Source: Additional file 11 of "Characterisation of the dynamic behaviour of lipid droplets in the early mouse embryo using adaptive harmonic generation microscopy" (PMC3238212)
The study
The authors built a laser-scanning harmonic generation microscope with adaptive optics and use it to image lipid droplets, without added labels, in living early mouse embryos, and test what the cytoskeleton contributes to droplet behaviour.

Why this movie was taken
It is part of the inhibitor experiments. A CD1 mouse embryo at the morula stage was cultured with cytochalasin D (1 µg/ml in the methods), which interferes with microfilament (actin) polymerisation. One panel shows third harmonic generation (THG) signal in grey as an extended focus projection of a stack of planes. THG needs no dye; it arises at interfaces and optical inhomogeneities, and lipid droplets are a major source of it in cells. The first frame is a text card. A clock is printed at bottom right and reads 16h:20m in the last frame. The caption says 10 min intervals, but 51 frames over this time suggest about 20 min per frame. Scale bar 20 µm.

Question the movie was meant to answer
How do the lipid droplets, and the embryo as a whole, behave over time when microfilaments are disrupted?

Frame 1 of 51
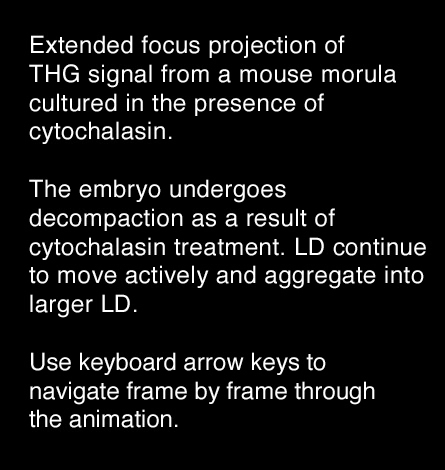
A mouse morula is a ball of roughly 8 to 32 blastomeres inside the zona pellucida. In untreated embryos, compaction flattens these cells against each other: E-cadherin holds the contacts, while cortical actomyosin tension at the free surfaces pulls the cells into a smooth mass. Actin filaments also drive the cytokinetic ring, so blocking their assembly commonly lets nuclei divide without the cells separating. Each blastomere carries lipid droplets, neutral-lipid cores (triacylglycerol and sterol esters) under a phospholipid monolayer, which store fuel and membrane precursors. In many cells droplets travel along microtubules by dynein and kinesin, while actin can hold or separate them. Their lipid–water boundary makes them strong THG sources without dye.

Cytochalasin D caps growing filament ends, so the experiment asks which behaviours need microfilaments: cell adhesion and shape, droplet movement, or droplet spacing. If droplets keep moving, actin assembly cannot be their only driver. Microtubules may not be either, because droplets in a nocodazole-treated morula of the same study also shift and gather. Gathering alone would not show that actin normally keeps droplets apart, since in normal development they become fewer and larger by the morula and blastocyst stages (PMC4920167).

The embryo's state cannot be judged yet, because this frame is only a text card. It gives the authors' conclusions, decompaction with droplets still moving and aggregating into larger ones, which the coming frames must test. Clustering and true fusion may be hard to separate in a projection.

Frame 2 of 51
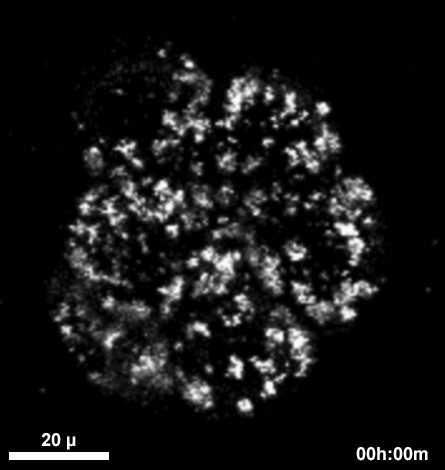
At the start of the clock the embryo is already loosely held. Its droplet-bearing cells bulge outward as separate lobes with clefts between them, most clearly at the top and along the right side, whereas a fully compacted morula would have a smooth outline. Weak cortical tension from lost actin would produce this, but so would an embryo that had not finished compacting. The movie does not show how long the drug has been present, so this is a baseline and not yet evidence of decompaction.

The blastomeres hold abundant lipid, much of it already in irregular clumps a few micrometres wide, with fine specks between them. Rounded droplet-poor areas inside several lobes are probably nuclei, which exclude droplets. One lobe at the upper edge is nearly empty except on the side facing its neighbours, suggesting uneven droplet distribution within that cell, although weaker signal at depth could contribute. Because the projection overlays planes, some clumps may be separate droplets stacked in depth.

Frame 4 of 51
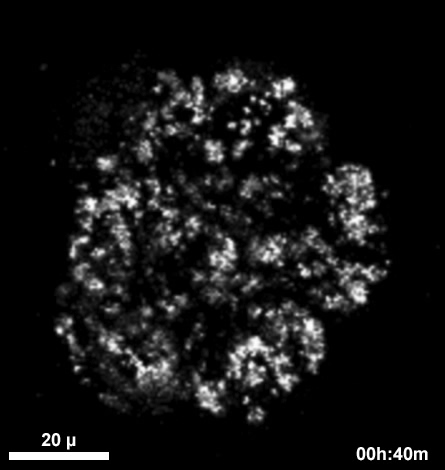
The blastomeres are shifting against one another and still moving their lipid, but the embryo is not loosening uniformly. The upper lobe draws away from the right-hand lobe and the cleft between them opens, while the notch beside the nearly empty lobe closes. The embryo as a whole has also turned by about 6°, so this looks more like cells rolling or repositioning on weak contacts than a general loss of adhesion.

Within the right-hand lobe, a clump on its inner side is gone by 20 min, leaving a broad droplet-poor zone with dense lipid along the outer edge at 40 min. In the lower lobe, droplets gather into an arc around a clearer area, while small droplets appear across the cleared centre of the upper lobe. If cytochalasin is already acting, droplets can redistribute without normal actin assembly, whether by microtubule transport or some other cytoplasmic movement, although the turning would also carry them. Individual droplets cannot be followed across 20 min gaps, and the clumps remain granular, so neither steady aggregation nor fusion is evident yet.

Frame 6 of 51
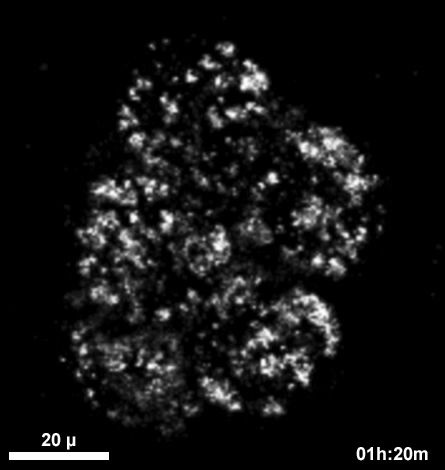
The embryo keeps turning, and its blastomeres then shift against each other in a larger step rather than separating steadily. The whole mass turns about 4° between 40 and 60 min, carrying the upper lobe toward the nearly empty cell and the right-hand lobe up beside it. In the next 20 min it turns about 6° more, and the upper lobe pushes outward. The cleft between these two, which had been opening, becomes shallower, and the one between the right-hand and lower lobes now stands out. Contacts are therefore rearranged without a clear net loss of adhesion. Turning alone is not enough, because the outline also lengthens in that step, from about 1.15 to 1.3 times as long as wide, so the cells must have shifted too. Weak cortical tension could permit this, though a dividing neighbour or a passive slip would also fit.

Lipid reappears inside the right-hand lobe's cleared zone, so the earlier clearing probably owed more to cell rotation than to directed transport. In the steadier lower lobe, the inner arc breaks into patches while the outer band persists, which suggests some local droplet rearrangement. Patches remain granular, with no convincing fusion.

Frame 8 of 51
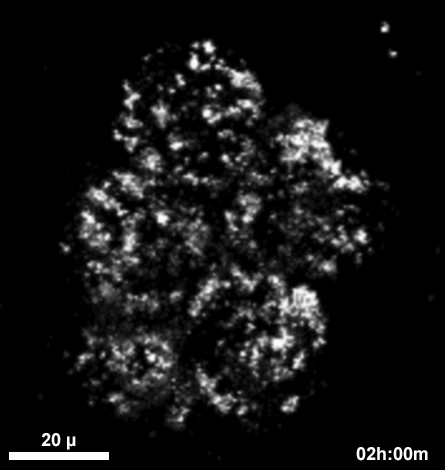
The blastomeres round up as individual spheres, which is the first sign here that fits decompaction. The change is slight at 1 h 40 min and clearer by 2 h. The upper cell takes a domed outline with deeper notches toward both neighbours, and droplets now form an arc along the inner side of the lower lobe, tracing a boundary roughly 25 µm across. Rounding is expected if weakened cortical actomyosin no longer flattens cells together, though rounding before division remains possible. The cells stay attached, so some adhesion persists.

Lipid also redistributes. In the right-hand lobe, the inner clump present through 1 h 40 min disperses or leaves that position by 2 h, while a patch near the outer surface becomes larger and denser. A compact patch also forms at the lower lobe's outer shoulder. Microtubule transport could gather droplets this way, but cell rotation could bring them into line in projection. Both patches remain granular, pointing to clustering rather than demonstrated fusion.

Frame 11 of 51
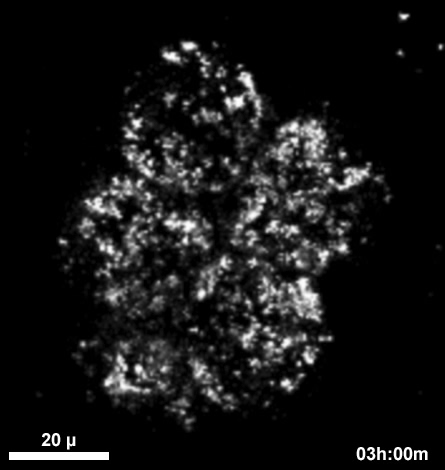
The blastomeres hold their rounded, loosely attached shape without separating further. The upper cell keeps its dome and the notches on either side persist, so decompaction seems to pause for this hour. That lasting roundness suits weak cortical tension better than brief rounding before division, although cytochalasin could also block cleavage after mitosis.

Inside the cells, lipid keeps rearranging. The right-hand lobe, sparse within at 2 h, fills with granular droplets by 2 h 40 min, and a band of droplets lines its inner side by 3 h. With lipid also concentrated on the inner side of the left lobe, a droplet-poor gap stands out where these cells meet the upper one. The lower lobe's arc is sharpest at 2 h 20 min, then breaks up as droplets appear across its clearer centre. Microtubule transport could do this, but cell rotation or a shifting nucleus could too.

The lower lobe's shoulder patch persists, showing that some clusters last an hour, but spreading elsewhere argues against steady, embryo-wide aggregation so far.

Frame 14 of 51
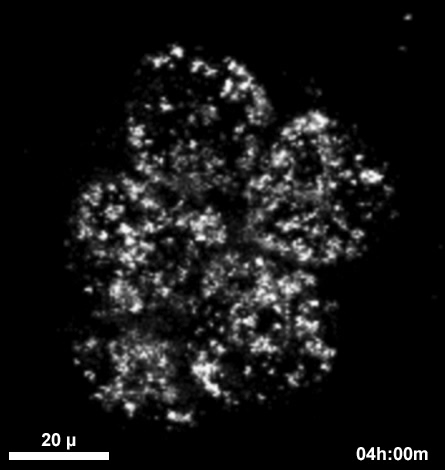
The right-hand blastomere rounds further while staying attached. By 4 h its lower border is a smooth curve, and a droplet-poor seam separates it from the lower lobe, so the loosening that had paused advances slightly here. This fits weak cortical tension, but the other contacts change little and no cell detaches.

Lipid clusters prove reversible. The lower lobe's shoulder patch, dense at 3 h, has loosened by 3 h 20 min and spread inward by 3 h 40 min; at 4 h droplets surround a clear spot about 5 µm across, perhaps a vacuole or part of a nucleus. The band along the right-hand lobe's inner side also breaks up by 3 h 40 min, while the left lobe's elongated inner patch becomes a compact cluster by 4 h. Gathering and scattering in neighbouring cells, with the embryo no longer turning measurably, suggest continuing droplet movement inside the cells. What drives it is not shown, and local cell rotation could contribute. The new cluster remains granular, so neither fusion nor net aggregation is established.

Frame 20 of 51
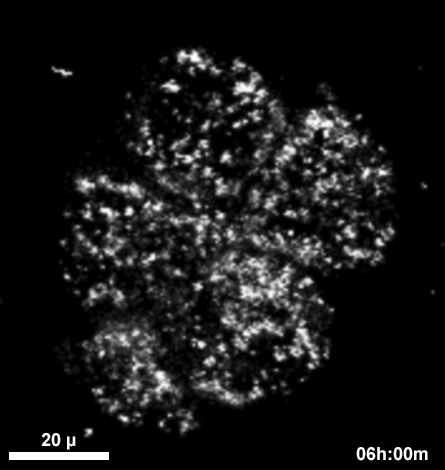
The blastomeres stay attached and lobed for these two hours, with no further separation. The right-hand cell remains rounded, but the droplet-poor seam between it and the lower cell becomes less distinct by 6 h, so the slight loosening noted at 4 h has not led to detachment.

Lipid keeps moving within these nearly stationary outlines. In the lower cell, the clear spot narrows to a flattened gap but stays in nearly the same place, so a vacuole or part of a nucleus remains possible. A dense cluster forms on its inward side by 4 h 40 min and broadens into a mass that persists to 6 h. Meanwhile, the patch at its lower inner edge stretches into a crescent and shifts along the outer border. Rotation could explain the shift, but the mass builds without the cell visibly turning.

The left cell's compact cluster has scattered by 5 h 20 min, and droplets spread across the formerly lipid-poor centre of the embryo. Across the embryo the coarse clumps of the first frames have by now loosened into finer, more numerous bodies, about 160 against about 100 at 0 h. So far the net trend is dispersal, the opposite of aggregation.

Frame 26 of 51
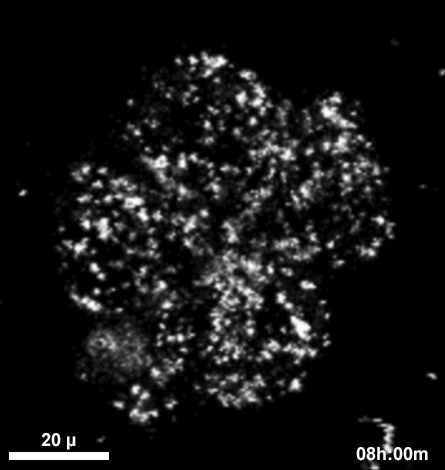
The blastomeres remain attached, with little change in the embryo's overall outline, while their lipid becomes more unevenly distributed. The left cell rounds slightly, its droplets settling by 8 h into coarser, better-separated spots with a small cluster at its lower edge. This is the first hint of the claimed aggregation beyond single patches, but the spots could be tight clusters or overlap in depth, so fusion is still unproven.

In the lower cell, the inward mass lasts all two hours, making it the most durable cluster so far. From about 7 h it extends outward as a granular column, and by 8 h a dense clump lies near the outer border across a droplet-poor zone, perhaps a nucleus. Microtubule transport could maintain such collections, though cell turning could reshape them.

The lower-left cell loses many discrete droplets around a fine, diffuse patch about 13 µm wide, already faintly present at 6 h. This may be altered cytoplasm or an overlying polar body; the movie cannot say which.

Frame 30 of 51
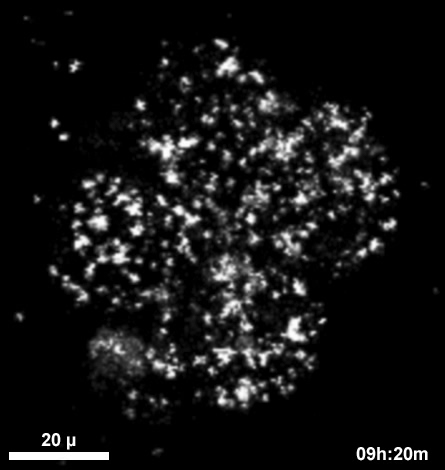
Lipid coarsens across much of the embryo over these 80 min, reversing the earlier dispersal and giving the strongest support so far for the claimed aggregation. The hint seen in the left cell at 8 h now extends to the upper and lower cells. By 9 h 20 min, fine grains are sparser, the number of separate bright bodies has begun to fall, and brighter spots and clumps stand apart across wider droplet-poor gaps. Several collections also last: a clump about 4 µm wide in the left cell stays recognisable from 8 h 20 min, and the dense one near the lower cell's outer border lasts throughout. Actin loss is not needed to explain this, since droplets in an untreated embryo of the same study also become fewer and larger. Tight clustering, fusion or droplet growth could each coarsen the pattern, while some fine grains may simply have faded from detection.

Aggregation is not uniform: the lower cell's long-lived inward mass shrinks and its granular column breaks into patches. In the lower-left cell the outermost droplets largely disappear, leaving the diffuse patch more isolated without clarifying its identity. The blastomeres remain attached and lobed, so this lipid reorganisation needs no further decompaction.

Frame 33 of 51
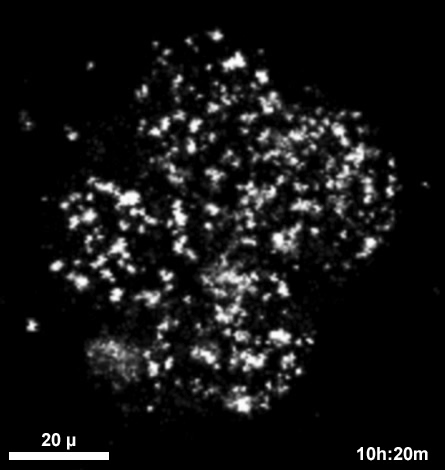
Droplets gather and separate at the same time in neighbouring parts of the embryo, so aggregation continues as an exchange between clusters rather than one-way growth. In the left cell, separate spots near the upper edge line up into a short bar by 9 h 40 min, and a compact clump about 4 µm wide forms at its inner end by 10 h 20 min. The cell's older clump, recognisable since 8 h 20 min, lasts to 10 h and then shrinks. Where the upper cell borders the nearly empty one, a branched cluster splits into two by 10 h and then into smaller spots.

The right-hand cell condenses a clump at its inner lower side but otherwise keeps finer grains, so coarsening differs between cells. Clusters that come apart were probably held loosely rather than fused; microtubule motors could both assemble and pull apart such groups, although overlap in depth may mimic some joining. The blastomeres stay attached and lobed, so decompaction does not advance.

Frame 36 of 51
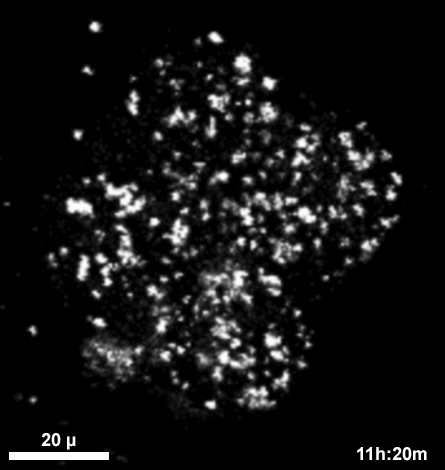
Lipid aggregation spreads into the right-hand cell, which had kept finer grains. Its droplets thin into coarser, separate spots and short clusters by 11 h 20 min, though they stay more numerous than in its neighbours, and the upper cell's pattern also opens up further. Larger groups now build by joining neighbours. In the left cell, a dense bar about 5–6 µm long appears near the outer edge by 11 h, and a separate inner group grows into a branched cluster roughly 8 µm across by 11 h 20 min. Toward the embryo's centre, two patches link into a column by 10 h 40 min, then draw into a compact clump over the next 40 min.

Stepwise linking followed by compaction suggests that droplets meet as they move and then stick together, though neither the motor nor the glue is visible here. The branched, granular shapes favour clusters over fused droplets, which should round up. Exchange continues, since the right-hand cell's inner lower clump loosens. The blastomeres stay attached and lobed, with no clear further decompaction.

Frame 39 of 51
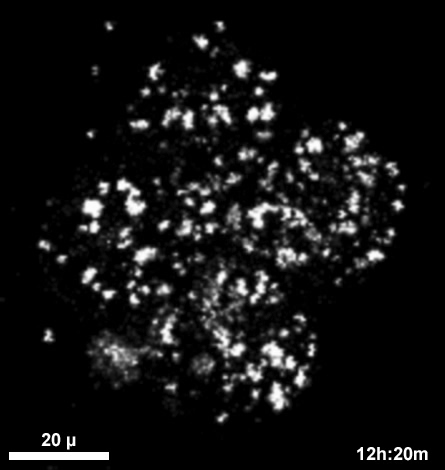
The left cell's lipid packs into fewer, more compact bodies. Its outer bar lasts through 12 h, then becomes a solid, nearly round mass about 4 µm across by 12 h 20 min. The branched cluster nearby separates into a rounded piece and a hooked clump, which then lie linked in an arc. Rounding is what surface tension would produce if droplets fused, so this is the best candidate yet, but a tightly packed cluster or a bar turned end-on could look the same. Exchange continues: the lower cell's long-lived inward mass disperses into fine grains in the last 20 min, while coarse lipid stays toward its outer side.

The upper cell gathers droplets in a row along its base by 12 h, above a widening droplet-poor band, and its notch with the right-hand cell is clearer. This may be slight renewed decompaction, although lipid leaving the boundary would also expose it. A second diffuse patch, about 4 µm wide, persists in the lower cell, its nature unclear.

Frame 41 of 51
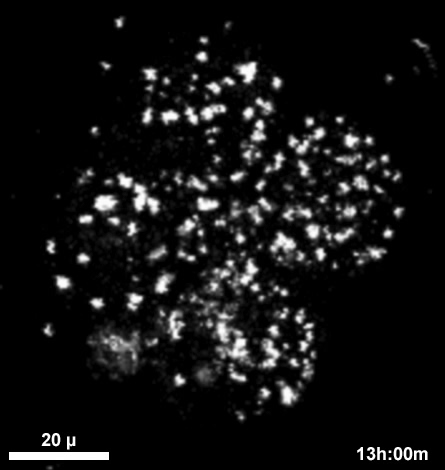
Droplets continue to link, part and regroup, and the left cell ends with fewer, more widely separated bodies. The compact mass there, the best fusion candidate at 12 h 20 min, has become a lumpy oval about 5 µm long by 13 h, and the hooked clump beside it straightens into a bar and then breaks into pieces. A fused droplet should stay round, so the mass is more probably a tight cluster, though overlap in depth could also change its shape. Lower in the same cell, scattered small droplets give way to a few compact spots with clear cytoplasm or a nucleus between them.

The right-hand cell's droplets join into curved chains by 12 h 40 min, then separate into discrete, fairly evenly spread spots. Chains could mark microtubule tracks, but this is a guess. In the lower cell, lipid regathers in the inward region while an outer clump loosens. The upper cell keeps its basal row and droplet-poor band, and the blastomeres stay attached and lobed.

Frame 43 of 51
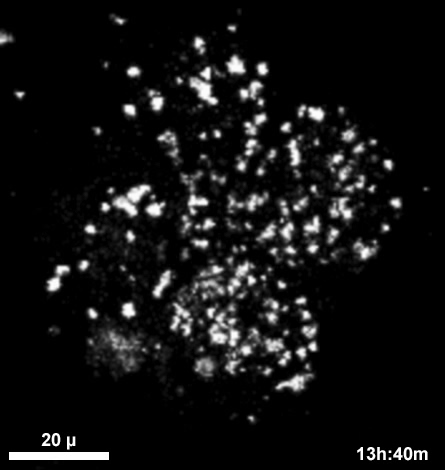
The upper cell dismantles its basal lipid row, so even this arrangement, kept since 12 h, was not fixed in place. The row is still recognisable at 13 h 20 min. By 13 h 40 min its inner part gives way to an oblique cluster about 7 µm long, nearer the free surface, while a small granular group appears in the droplet-poor band. That band was therefore not permanently closed to lipid, although cell rotation could also bring droplets across it.

The left cell gathers its upper bodies into a tight group with clear gaps between the lobes. Its former compact mass no longer stands out as a rounded body, which further favours clustering over fusion. The lower cell behaves differently: granular droplets spread along its inner side and trace a curved border, while its outer clump stretches along the periphery. Droplet movement therefore continues, probably alongside slight cell turning. That border may reflect rounding, but the blastomeres remain attached and decompaction does not clearly advance.

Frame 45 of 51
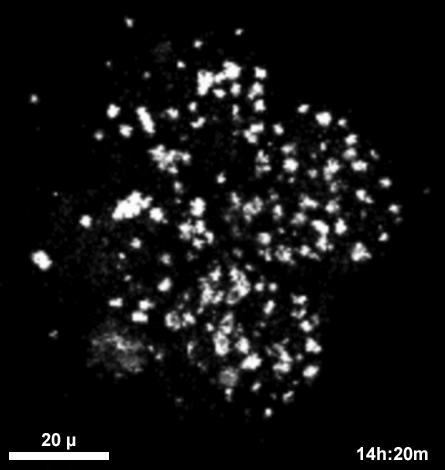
Droplets keep joining into larger groups, and in several cells smaller pieces are drawn together. In the left cell, the separate upper bodies pack into a granular patch by 14 h, then into one lumpy oblong mass about 8 µm long. In the upper cell, the oblique cluster reshapes and links with its neighbour near the free surface. The small group on that cell's inner side compacts, then spreads into a branched cluster. Such uneven, branching outlines again favour droplets sticking together over fusion, with overlap in depth still possible.

The lower cell does the reverse at its edge: its peripheral clump thins at 14 h and splits into spots. Its inner granular lipid resolves into clumps, some ring-like, perhaps droplets around a small compartment. The diffuse 4 µm patch shifts several micrometres outward intact, so it is probably a discrete body carried by transport or cell turning.

The upper cell's interior clears again, perhaps exposing a nucleus. The blastomeres stay attached, with no clear further decompaction.

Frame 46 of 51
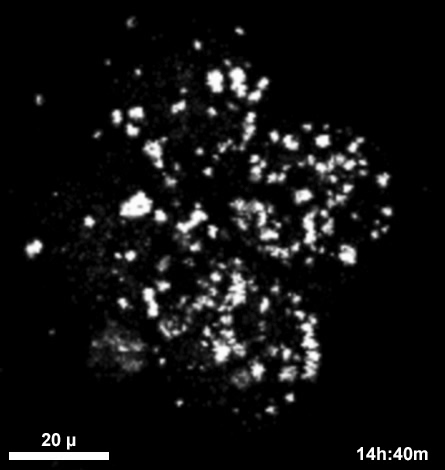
The right-hand cell pulls in or rolls away from the notch it shares with the upper cell. Its uppermost droplets now lie about 4 µm lower, while droplets along the upper cell's facing side form a short column that marks out a steeper cleft. This may be a small step of decompaction, but cell turning or lipid leaving the surface would look similar, and the cells remain attached.

Lipid gathering is widespread in this interval. In the lower cell, separate spots along the outer border join into a chain about 13 µm long, and several ring-like groups become a solid clump. The right-hand cell assembles a bar about 7 µm long, and the left cell's oblong mass tightens to about 6 µm. Separation continues too, as the upper cell's linked cluster parts into two compact bodies. The chain probably reflects droplets delivered to or held near the cortex, perhaps along microtubules. Its beaded form again favours clustering over fusion.

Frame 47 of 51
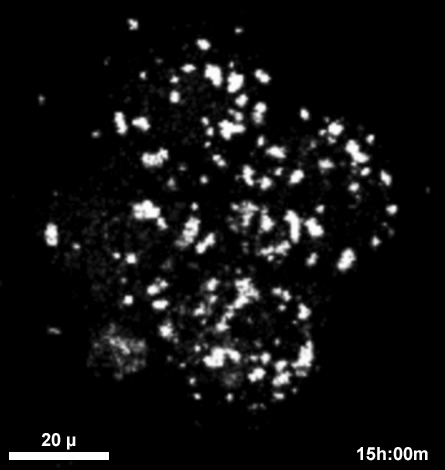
The blastomeres continue to pack their lipid into fewer, denser groups; separate bright bodies fall from about 110 to 85 in this one interval. In the lower cell, the 13 µm peripheral chain shortens into a clump about 6 µm long, leaving a separate droplet group farther up the border. Its droplets were therefore not firmly anchored along the cortex. In the right-hand cell, many fine grains give way to compact spots, and a smooth bar lies beside a chunky clump on the inner side. Droplets that meet probably stick, although slight cell turning would also shorten chains in projection.

The upper cell loses its column beside the notch, while a branched clump about 5 µm across forms farther inside. The right-hand cell again has a droplet about 2–3 µm above its previous uppermost ones, so the apparent pulling-in at 14 h 40 min now looks more like droplet movement or cell turning than decompaction. The left cell's mass stays lumpy, favouring clustering over fusion. The blastomeres remain attached.

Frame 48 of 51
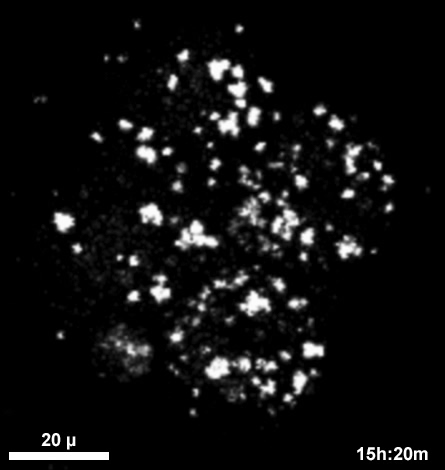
The blastomeres draw linked droplets into tighter groups while looser ones come apart, all within a nearly unchanged, still attached outline. In the lower cell, an oblique column on the inward side gives way to a lumpy clump about 6 µm across, with a beaded arc of finer droplets behind it. Near the embryo's centre, two elongated groups join into a branched cluster about 8 µm long. Droplets in these groups may pull or jostle closer together, though slight cell turning could also shorten a column in projection.

The right-hand cell offers a useful test of fusion: where its smooth bar lay, there is now an open, ring-like group of several droplets, and its compact outer body also looks granular. A smooth outline at one time point therefore does not demonstrate a single fused droplet. In the study's close-up movie of droplet aggregates, clumps likewise change shape continuously while their component droplets stay resolvable. The lower cell's 6 µm peripheral clump gives way to two separate bodies, so cortical collections remain short-lived. A rounder mass about 4–5 µm wide lower in that cell could be partly fused, but its edge is still uneven.

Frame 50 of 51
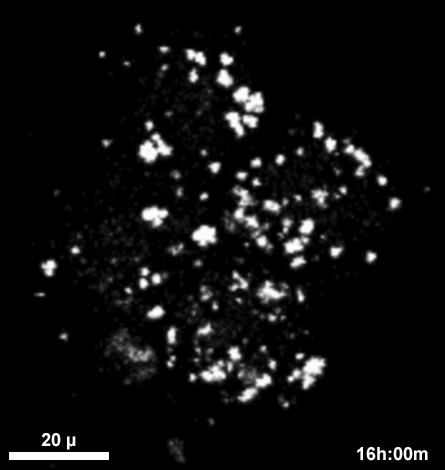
The blastomeres both compact and loosen their lipid groups, which again argues for reversible clustering. Near the embryo's centre, the branched cluster shortens to a bar by 15 h 40 min and becomes a lumpy mass about 5 µm wide by 16 h. The lower cell's rounder mass, a possible partial fusion, instead loosens into grains by 15 h 40 min and spreads along the border, so it was probably clustered droplets. Two bodies at that cell's outer side meanwhile come together into a clump about 6 µm across. In the left cell, a compact peripheral body seems to travel about 9 µm along the edge and ends three-lobed, suggesting microtubule transport or cell turning.

The right-hand cell's ring-like group gives way to a bar, and its droplets now line the free surface around a clearer interior. Its topmost droplet lies about 3–4 µm lower, so the notch with the upper cell looks wider. Similar changes reversed earlier, and the cells remain attached, so further decompaction is uncertain.

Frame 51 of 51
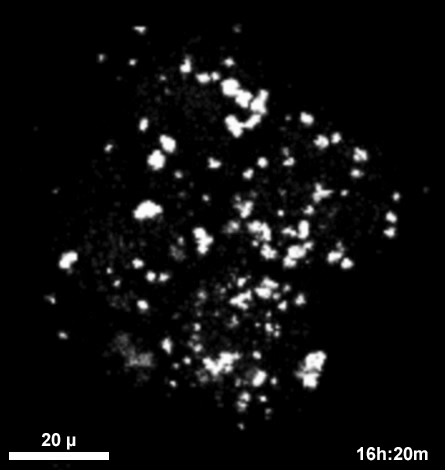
The blastomeres end the movie still moving their lipid, with groups joining and parting while the cells stay attached. In the upper cell, several bodies link into a hooked chain near the free surface, and at that cell's base, on the side of the nearly empty cell, a clump and its adjoining bar separate into two compact bodies. In the left cell, a branched mass becomes a smoother oval about 5 µm long. The central lumpy mass opens into an upright, three-lobed group, so it was probably clustered rather than fused, although turning could contribute. The right-hand cell's topmost droplet is about 2 µm higher again, which weakens the case for decompaction at 16 h.

Over 16 h, lipid does not coarsen steadily. Coarse clumps at the start loosen into about 160–170 finer bodies by 6–8 h, and these then give way to about 75 larger ones, as detected signal falls. Movement and aggregation therefore continue under cytochalasin, but an untreated embryo of the same study coarsens too, so actin loss need not cause it. Fusion remains unproven. Decompaction is limited to early rounding of already lobed cells. No blastocoel appears, whereas the untreated embryo, which began as a compacted morula, has a cavity by 8 h.

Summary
Blastomeres store neutral lipid in droplets. In many cells microtubule motors move droplets, while actin can hold them apart. Cortical actomyosin also helps press morula cells together, so cytochalasin could affect both systems. This embryo was already lobed when the clock started. It turned by roughly 20° in the first two hours or so, lengthening in a step at 1 h 20 min. Its cells rounded somewhat by 2 h, with a slight further loosening at 4 h, but they stayed attached to the end, and no blastocoel appeared.

Lipid kept rearranging throughout. The coarse clumps of the first frames loosened into finer grains, from about 100 separate bright bodies at 0 h to 160–170 at 6–8 h. From 8 h, first in the left cell, the pattern coarsened again. This spread to the upper and lower cells by 9 h 20 min and began in the right-hand cell by 11 h 20 min, though that cell stayed fine-grained until after 14 h 40 min. By 16 h 20 min about 75 brighter, widely spaced bodies remained, some 5 µm or more across. Groups still joined and parted, so net coarsening was built from reversible encounters.

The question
The movie answers this partly. It clearly shows lipid redistributing for 16 h under cytochalasin, dispersing first and then coarsening into larger collections (compare frames 2, 20, 33, 45 and 51). With 20 min gaps, individual droplets cannot be tracked, and cell turning accounts for some of the movement. "Larger LD" is not established: candidate fused bodies became lumpy or split (frames 41, 48 and 50), so clustering explains most of them better, though some fusion or growth remains possible.

The study's other movies limit what can be credited to actin loss. In an untreated embryo followed from compacted morula to blastocyst, droplets also become fewer and larger, from the first hours, and in normal development larger droplets by these stages have been taken to suggest fusion (PMC4920167). In a nocodazole-treated morula, droplets still move and gather. Coarsening therefore continues despite cytochalasin rather than demonstrably because of it, and microtubules alone are unlikely to drive it.

Decompaction is weakly supported. The embryo was lobed in frame 2, rounded mainly by frame 8, and later changes reversed. The untreated embryo is smooth and has a blastocoel by 8 h, so the lobed shape and missing cavity fit actin loss. However, it started more compacted, and the time of drug addition is not shown.

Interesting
1. Coarsening began about 8 h into the movie, after hours of dispersal, and at different times in neighbouring cells. In the untreated embryo it was under way within hours. This could reflect developmental stage, lipid metabolism or drug response. I am fairly sure of the dispersal and the asynchrony, but not of the cause. Stage-matched embryos with a cell-cycle reporter, with and without drug and washout, would test it.

2. The fine-grain signal fell as large bodies appeared, and total detected signal also dropped. Small droplets may have joined clusters, been consumed, or faded from detection. I am confident of the decline, but not of lipid loss. Neutral-lipid staining in 3D, with lipase inhibition and a stage-matched control, would separate these.

3. A diffuse patch about 13 µm wide, recognised by 8 h, persisted in the lower-left region as discrete droplets disappeared around it; by 16 h 20 min it was smaller and fainter. It could be a polar body, a dying cell or altered cytoplasm. I am sure it lasted for hours, but unsure of its identity. Membrane, DNA and caspase markers would distinguish these.

